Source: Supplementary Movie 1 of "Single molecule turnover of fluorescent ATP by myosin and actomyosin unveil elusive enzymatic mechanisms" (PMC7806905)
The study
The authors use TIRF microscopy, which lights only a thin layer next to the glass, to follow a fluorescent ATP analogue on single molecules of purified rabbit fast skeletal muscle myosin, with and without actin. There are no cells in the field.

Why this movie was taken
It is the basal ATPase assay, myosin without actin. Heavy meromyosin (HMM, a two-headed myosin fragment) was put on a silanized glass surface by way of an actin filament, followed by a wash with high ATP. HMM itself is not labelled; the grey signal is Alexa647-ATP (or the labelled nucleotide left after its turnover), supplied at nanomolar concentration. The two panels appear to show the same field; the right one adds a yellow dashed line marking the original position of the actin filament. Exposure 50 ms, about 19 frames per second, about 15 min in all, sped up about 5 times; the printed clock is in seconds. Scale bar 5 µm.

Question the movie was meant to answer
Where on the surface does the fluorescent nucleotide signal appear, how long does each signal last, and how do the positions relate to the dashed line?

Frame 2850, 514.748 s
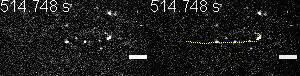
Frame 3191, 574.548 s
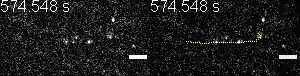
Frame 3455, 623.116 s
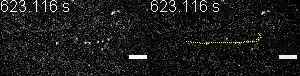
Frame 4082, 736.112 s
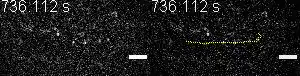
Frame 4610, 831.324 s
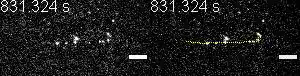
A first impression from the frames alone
A class of track sites stays lit for about 130 to almost 290 s. Seen (notes): signal persists at about 469 to 602 s, 617 to 887 s and 617 s to the end, with no gap longer than a few seconds. Known: basal turnover of skeletal myosin without actin is typically about 10 to 20 s, while a super-relaxed state with turnover of minutes is described for muscle myosin. Inference: this may be a slow HMM state, overlapping turnovers of close molecules or both heads, or non-releasing nucleotide ended by bleaching. The bleaching rate cited in the notes, about 0.004 per second, means a mean life near 250 s, so the longest signals could be simply bleach-limited. That makes their true lifetimes unknown.

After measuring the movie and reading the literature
Three minutes-long glows have mixed, ordinary causes
Three of 22 spots on the former actin track stay lit for 131 to 286 seconds; at two of the three more than one glowing molecule can be told apart, and at the third the data cannot separate overlap, a nucleotide that is never released, or a slow myosin state.

The deciding tests cannot be run on this movie: shuttered light, a cold-ATP chase and HMM-free glass. What follows says what is seen at three sites and leaves their cause open where it must.

Skeletal myosin without actin normally holds its nucleotide for 10-20 s. The first reader saw three track sites lit for 130 to 290 s. The light is there: each site is above threshold in 93-99% of frames with gaps of at most two samples, and the hook site is still lit at the end. After merging neighbouring pixels, 3 of 22 track sites have runs of 130 s or more and 2 reach 250 s; the 40% site falls at 128 s by this count.

At 2 of 3 sites more than one emitter can be told apart. Near the hook the centre moves about 0.4 um near 700 s while the hook spot barely moves in x. At the 40% site the extra light in bright phases lies about 0.3 um from the dim-phase centre, at 2.8 standard errors. At the hook, and near the hook after 726 s, no second position is resolved. All three change brightness, but an off-track spot does so as well, so steps alone do not prove overlap. Vertical shifts are stage drift.

Simulated overlap with the paper's rates makes the 40% run and the 170 s part near the hook unremarkable among ten sites (0.18-0.69), but the hook run less so (0.04-0.24). For the hook, a nucleotide that is not released until it bleaches fits best; at 0.004/s it would last 286 s about one time in three. That is inference.

Long runs also occur off the track, 4 of 114, two of them lit from the first frame, yet none reaches 250 s. The longest are thus commoner on the track, which crowded heads or a myosin cause would both give. Movie 2 has one steady 300 s spot among 17 on-line sites.

The paper does not report these runs but names overlapping heads and irreversible binding, counts only one-step events at sites with ten or more, and plots S1 dwells to about 220 s, ascribed to heads stuck to the surface. Against dead heads, the basal sample had a cold-ATP wash.

A super-relaxed state at 0.004/s is known in rabbit myofibrils (PMC9674027); isolated rat skeletal HMM shows one faster phase. I give it about 8%. No new class of site is shown.

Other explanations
1. One ordinary turnover at 0.055/s: not tenable, P=7e-4 at 131 s and 1.5e-7 at 286 s.
2. Super-relaxed HMM, about 8%. For: 0.004/s SRX in rabbit psoas myofibrils (PMC9674027); with bleaching P=0.10 for 286 s; the two longest runs are both on the track (2 of 22 against 0 of 114), though crowding of heads predicts that too. Against: drug-free HMM in the source needs no such phase (Figs 2e, 6d); rat skeletal HMM chase is a single exponential. It cannot be told from non-release.
3. Surface-distorted head at about 0.02/s: Fig. 5 shows this phase for S1, about 5% of events, with dwells to about 220 s. P=0.07 at 131 s, 0.003 at 286 s. Counted in (b).
4. Contaminant or dye stuck to glass: likely for off-track spots lit at frame 1; less so for the three sites, which flicker on and off before.
5. Single dye whose brightness varies with height above the glass: the source reports such noise. It would remove the need for overlap at the hook; not excluded.
6. Drift or focus as cause of the persistence: no; they explain only the shared y shifts.
7. Leftover actin fragment: possible by the supplement, but actin speeds release.

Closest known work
Nearest: PMC7806905 (source, opened): same movie and assay; states the overlap and non-release explanations, plots S1 dwells to about 220 s and a bleaching-limited phase with AmBleb. Left as new: only that 2 of 22 track sites in its own drug-free movie show unbroken runs of 274-286 s.
PMC9674027 (opened by keyword): single Cy3-ATP on rabbit psoas myofibrils, 0.36, 0.04 and 0.004/s after correction for bleaching; same readout, but thick filaments, not isolated HMM.
PMC10819765 (opened by keyword): mantATP chase of cardiac and rat skeletal HMM, one exponential, no SRX; ensemble.
PMC11615843 (opened by keyword): fluorescent ATP on cardiac S1L with actin, single-step rule, overlap in 3x3 ROI; traces of mainly long dwells were not detected.
PMC6494787 (opened by keyword): ATP-insensitive dead heads in HMM preparations; motility readout.
Search hits only, not opened: PMC12023885, PMC9691020, PMC7948491.

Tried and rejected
Hook y shifts read as molecule exchange: rejected, shared by other spots. The 40% site y shift near 509 s: same. Repeated frames: none (smallest difference 30.2, median 32.0). Counting molecules by intensity: dropped, saturation. Steps as proof of overlap: dropped, off-track (19,42) steps too. My first statement that the behaviour is not special to the track: narrowed, since 0 of 114 off-track sites reach 250 s. 'Mostly overlap' for all three sites: dropped, resolved at 2 of 3 only. Site counts in a check were replaced by the merged counts of a check.

